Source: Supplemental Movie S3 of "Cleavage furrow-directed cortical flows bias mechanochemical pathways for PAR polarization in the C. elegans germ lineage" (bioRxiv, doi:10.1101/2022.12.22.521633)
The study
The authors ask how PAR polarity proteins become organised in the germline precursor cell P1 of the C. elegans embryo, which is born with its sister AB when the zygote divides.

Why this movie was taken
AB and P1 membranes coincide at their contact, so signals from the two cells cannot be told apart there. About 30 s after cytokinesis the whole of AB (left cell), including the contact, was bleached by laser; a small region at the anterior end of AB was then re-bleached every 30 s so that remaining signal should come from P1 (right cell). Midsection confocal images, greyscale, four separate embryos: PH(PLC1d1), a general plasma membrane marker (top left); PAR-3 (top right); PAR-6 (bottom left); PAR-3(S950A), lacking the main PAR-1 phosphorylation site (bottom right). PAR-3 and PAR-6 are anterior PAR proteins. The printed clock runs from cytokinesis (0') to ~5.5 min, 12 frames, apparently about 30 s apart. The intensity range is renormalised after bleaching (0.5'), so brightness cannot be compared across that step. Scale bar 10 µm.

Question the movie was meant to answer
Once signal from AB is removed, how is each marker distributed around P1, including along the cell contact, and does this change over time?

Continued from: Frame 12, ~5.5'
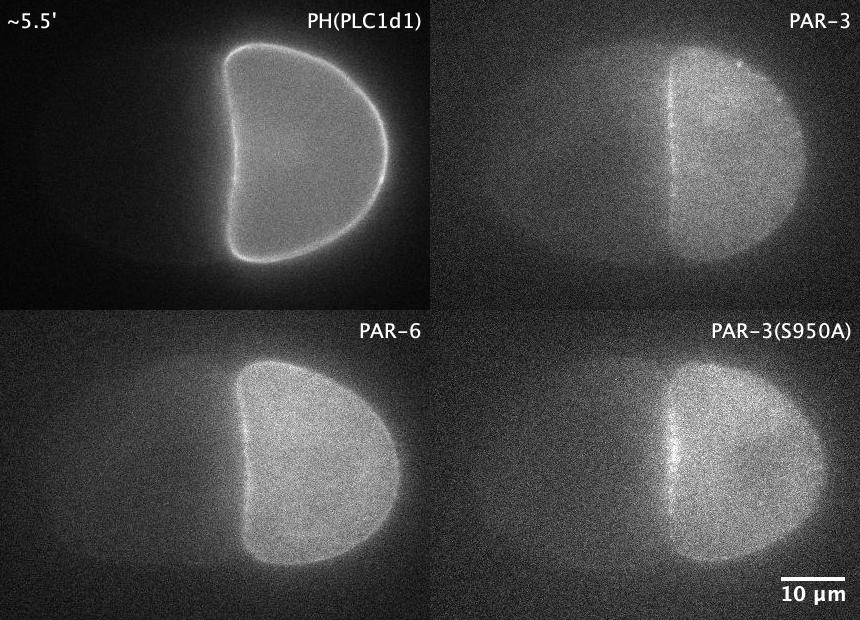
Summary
When the zygote divides, P1 holds anterior PARs largely in its cytoplasm: at 0' its outer cortex is nearly bare, while AB's cortex and the contact are rich in PAR-6. Bleaching AB at 0.5' also darkens P1's side of the contact, so the movie then follows how P1's fluorescent molecules re-enter that cortex. PH returns by ~1.0' and is nearly steady by ~1.5', showing that the membrane is continuous and PH exchanges quickly. The PARs arrive later, mostly from P1's cytoplasm: PAR-3(S950A) as a hint at ~1.5' and a clear line by ~2.0', wild-type PAR-3 and PAR-6 faintly at ~3.0' and clearly by ~4.0'. All three lines last to ~5.5'. PAR-3 is beaded, as expected of oligomers that bind membrane stably; PAR-6 is thinner and smoother and, from ~4.5', also forms a faint rim on P1's outer cortex. Known antagonism by PAR-1 could explain the weaker wild-type line. The rise may be partly slow replacement of bleached PARs already bound there: other work links P1's first polarity to contact PARs delivered by flows during cytokinesis (PMC12632793).

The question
Mostly answered for distribution. P1 carries anterior PARs along its contact with AB and not comparably on its outer cortex, whereas PH surrounds P1 throughout (compare ~1.5', ~3.0', ~4.0' and ~5.5'). PAR-3(S950A) is strongest at the contact's centre, wild-type PAR-3 forms beads mainly along one half, and PAR-6 a thin line. Over time S950A rises until ~3.0' and then stays nearly level while its band broadens; wild-type PAR-3 is still rising at ~5.5', and PAR-6 mostly levels off after ~4.0'. Timing is hard to interpret, because the bleach hit P1's contact side and recovery can resemble new recruitment. AB regains a little signal by ~1.0', so a small supply from it is unlikely to matter but not excluded. Single embryos cannot establish the mutant difference, and PAR-3 and PAR-6 appear too close together to give an order.

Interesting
1. PAR-3(S950A) peaks mid-contact from ~2.0' to ~5.5', falling almost to nothing near the edges; PH is only about 1.5 times brighter there. Both PAR-3 forms were also brightest near the middle at 0', where the furrow closes last. In the companion cortical movie of dividing zygotes, S950A clusters on both sides drift toward the furrow, so flow could have left this peak, with self-association keeping it. I am sure of the pattern, less of the cause. Myosin inhibition during furrowing or oligomerisation mutants would separate these.

2. PAR-6 slowly gains a faint rim on P1's outer cortex by ~4.5'–5.5', while neither PAR-3 form builds one. This cortex was not bleached, so recovery does not explain it. PAR-6 accumulating around P-blastomeres early in the cell cycle is reported elsewhere (PMC12632793). The rim is weak and from one embryo; following more embryos to P1 mitosis would show whether it is then cleared.

3. The PH and PAR-6 contacts bow toward P1 by ~4.0'–5.5', while the PAR-3 contact stays nearly straight. An unbleached embryo in a companion movie bows the same way, more strongly after ~7', so laser damage is not needed. AB may have higher pressure or tension; cutting each outer cortex would test it.

